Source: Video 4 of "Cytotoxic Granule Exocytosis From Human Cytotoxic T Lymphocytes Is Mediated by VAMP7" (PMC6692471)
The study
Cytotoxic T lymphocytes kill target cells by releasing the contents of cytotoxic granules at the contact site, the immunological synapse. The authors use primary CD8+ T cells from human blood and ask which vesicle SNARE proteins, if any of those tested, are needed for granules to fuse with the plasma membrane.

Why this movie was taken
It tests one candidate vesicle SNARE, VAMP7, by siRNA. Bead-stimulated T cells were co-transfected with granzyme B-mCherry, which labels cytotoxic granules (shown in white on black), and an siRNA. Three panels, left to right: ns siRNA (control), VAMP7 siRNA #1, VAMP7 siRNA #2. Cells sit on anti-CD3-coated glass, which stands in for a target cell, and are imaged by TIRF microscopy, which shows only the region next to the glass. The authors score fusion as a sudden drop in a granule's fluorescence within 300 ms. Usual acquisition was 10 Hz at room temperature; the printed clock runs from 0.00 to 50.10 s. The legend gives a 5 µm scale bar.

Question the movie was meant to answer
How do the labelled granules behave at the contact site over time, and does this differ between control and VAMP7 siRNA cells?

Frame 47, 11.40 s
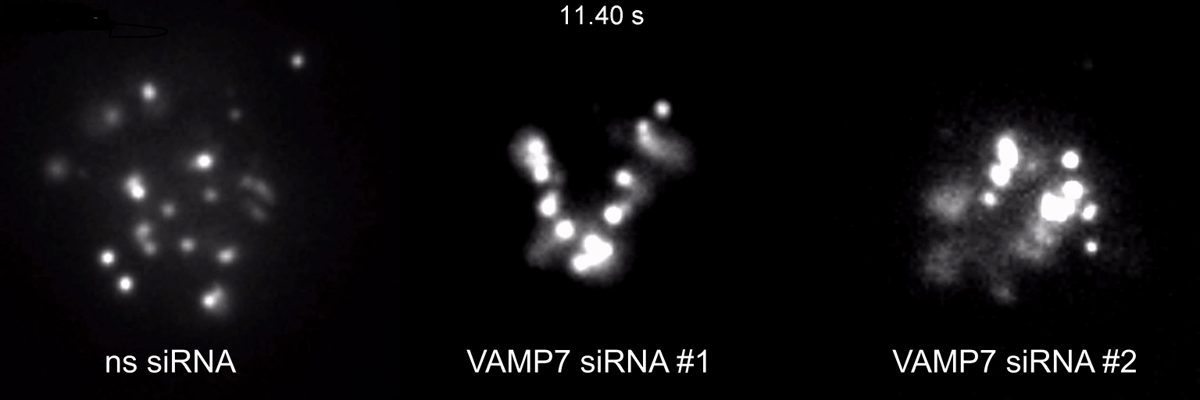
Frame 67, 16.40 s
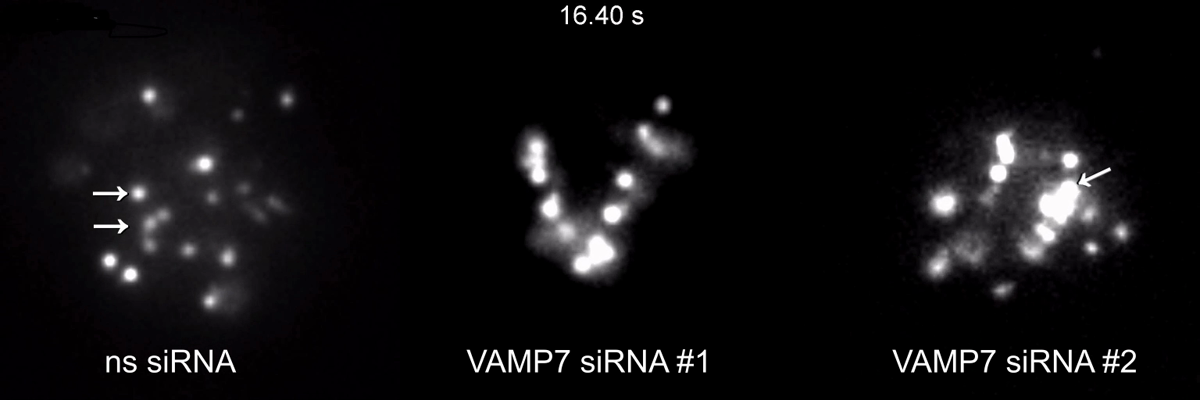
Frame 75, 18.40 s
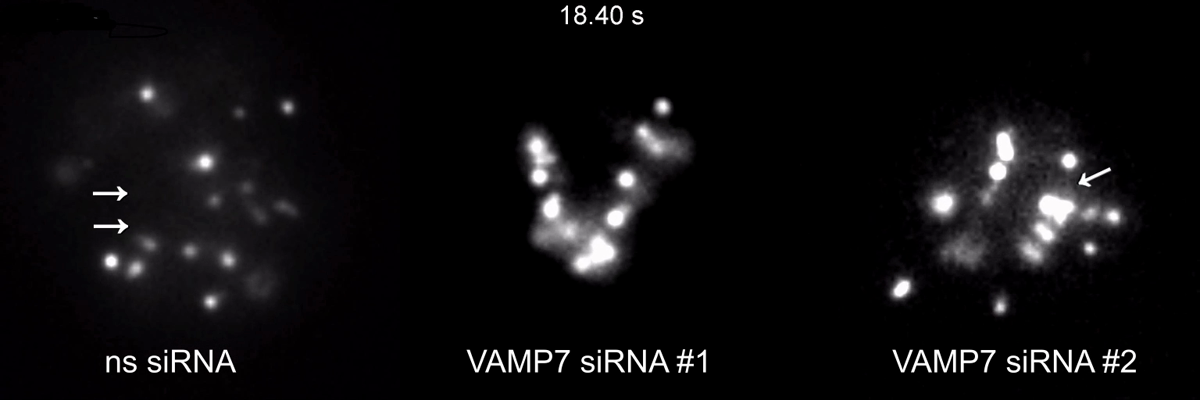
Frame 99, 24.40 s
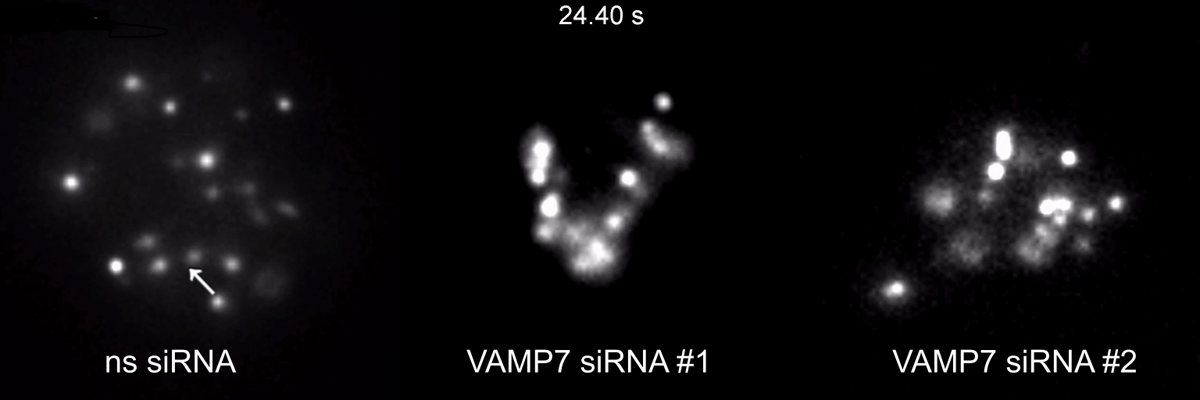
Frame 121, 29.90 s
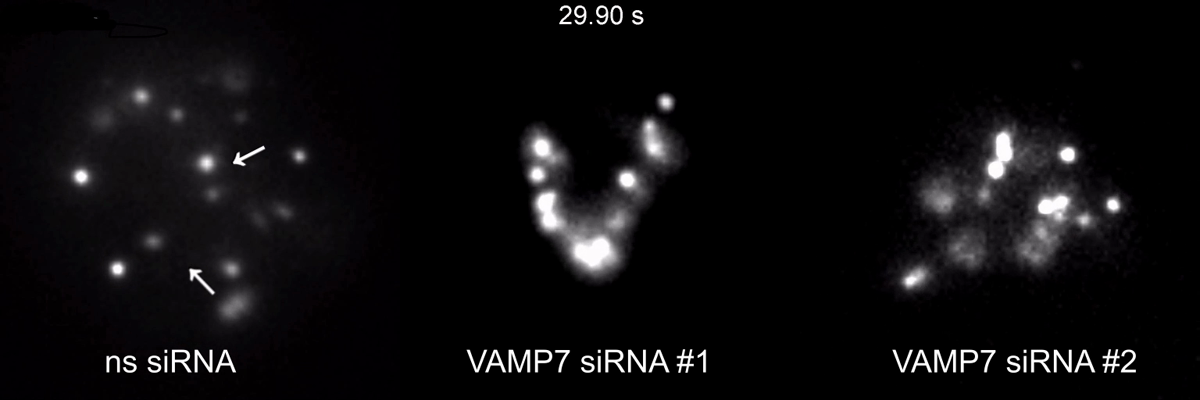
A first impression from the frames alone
Control contact empties from the middle: most lost granules are inner, while new and surviving granules form a peripheral ring. Seen: at the start granules cover the control contact. The abrupt losses take the inner-left chain, the lower inner granules, the central arrowed granule and its dim neighbour. Granules that sharpen from haze do so mostly near the edge (about 9.4, 21.2, 24.4 and 44-48 s), and at the end most compact granules lie near the rim around a nearly empty centre. The notes report falling numbers but not this spatial sorting. Established: CTL synapses have a central actin-poor secretory region in many settings. Inference: entry at the rim and release further in may be separate steps. Alternatively, older granules were simply more central when recording began.

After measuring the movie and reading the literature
One control T cell loses inner granules first
In one control killer T cell, nine of ten granules that suddenly vanished lay in the inner half of the contact, but the paper's other cells did not clearly show the same thing.

The claim does not clearly extend beyond one cell, and no marker shows where the contact edge or the actin lies. What follows concerns that control cell.

A killer T cell pressed on anti-CD3 glass begins with granzyme B granules scattered over its contact. I tracked them to ask whether those that vanish lie further in than those that could have vanished but did not. Ten disappear in steps between frames 69 and 133, nine of them in the inner half. Their mean distance from the centre is 0.36 of the radius, against 0.54 for granules available at those moments (P=0.002). Treating near-simultaneous neighbours as one event weakens this to P=0.023. It survives other centres (P up to 0.046), brightness matching (P=0.007) and comparing only granules seen from the first frame (P=0.003, or 0.047 with another centre). Since the idea came from this movie, these values are exploratory. One outer granule, track 18, brightened and dropped sharply near frame 55; it may be an outer fusion that I did not count.

The ring is overstated. Outer granules also fell, from eleven to seven, and nine survivors scattered at random would leave such a hole about one time in seven. Six of eight late granules appeared outside. One edge arrival, track 19, slid inward and then vanished; another slid inward and stayed; two outer granules moved outward. Separate entry and release steps are therefore barely supported.

Elsewhere the count is unfavourable. Video 1 control losses lie further out than the pool (0.90 against 0.67, P=0.82), as do those of the siRNA #2 cell (0.71 against 0.63, P=0.81); siRNA #1 gives one event. The marked toxin-cell fusion in Video 1 is peripheral, and Video 2 has two of three inner. These tests are weak, because the cells are clumped and events few.

The source paper counts fusions but does not measure their position. A central release zone is established: actin clears centrally and granules dock there (PMC4448150; PMC7177831). Integrin contacts can place fusion elsewhere (PMC9184626). The same laboratory found that fusion ends with granules still present and that mobility does not mark fusing ones (PMC4546685).

My reading is an inner bias in one cell, probably known central secretion, with chance in a single cell almost as likely. Why the inner granules go first is untested.

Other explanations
1. Chance, or one local patch of fusion in a single cell (about 40%). For: three adjacent granules go at frames 69-70; 5 other granzyme B cells do not clearly repeat it; the hole itself is not significant. Against: merged events still P=0.023 and losses lie on several sides of the centre.

2. Older or better docked granules were central when recording began (about 10%). For: 8 of 10 lost granules were present at frame 1 and they were brighter then (P=0.027). Against: within that group the lost ones are still more central, and brightness matching keeps the effect. True age is unknown.

3. TIRF geometry hides outer fusions as fades (about 5%). For: outer losses are often gradual (tracks 15, 26), and track 18 and the 0.86 fade could be missed fusions. Against: outer granules 3, 14 and 29 stay compact to the end, and the step at r=0.64 was visible.

4. Arrows, splicing, bleaching or drift: not supported. Arrow tracks were removed by hand or by immobility, no frames are duplicated, and losses are local steps.

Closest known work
Nearest: PMC4448150 (passages opened): actin clears centrally, and centrosome and granules dock in that low-actin area before secretion, including CTL on antigen-coated glass. Same: central secretion. Left as new: only that fusing and non-fusing GzmB granules in one human cell differ in radius.

PMC7177831 (passages opened): same group; states that exocytosis occurs in the secretory domain of the cSMAC. No radial distribution in the passages read.

PMC4546685 (passages opened): same laboratory and GzmB-mCherry in human CTL; about 5 fusions per cell, fusion ends with granules remaining, mobility does not separate fusing from non-fusing. Position not compared in the passages read.

PMC9184626 (passages opened): integrin contacts and small actin openings guide fusion; argues against a simple centre rule.

PMC2791175, PMC3172191, PMC7273742, PMC5241346: openings only, not opened.

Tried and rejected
Haze as a true contact edge: proxy only. Uniform-disc test for a ring: not significant. Automatic detection added a slow fade at frame 134, r=0.86, left out of the ten. Brightness alone: matched test keeps the effect. A run printed as 'excluding arrowed' in a check still included an arrowed loss, so it is not used. Nulls in the siRNA and Video 1 cells are weak: clumps, saturation, fragmented tracks; the TeNT spot pool is inflated (171 spots). Not run: the test with track 18 included. Cannot be run here: actin or footprint marker, many control cells.

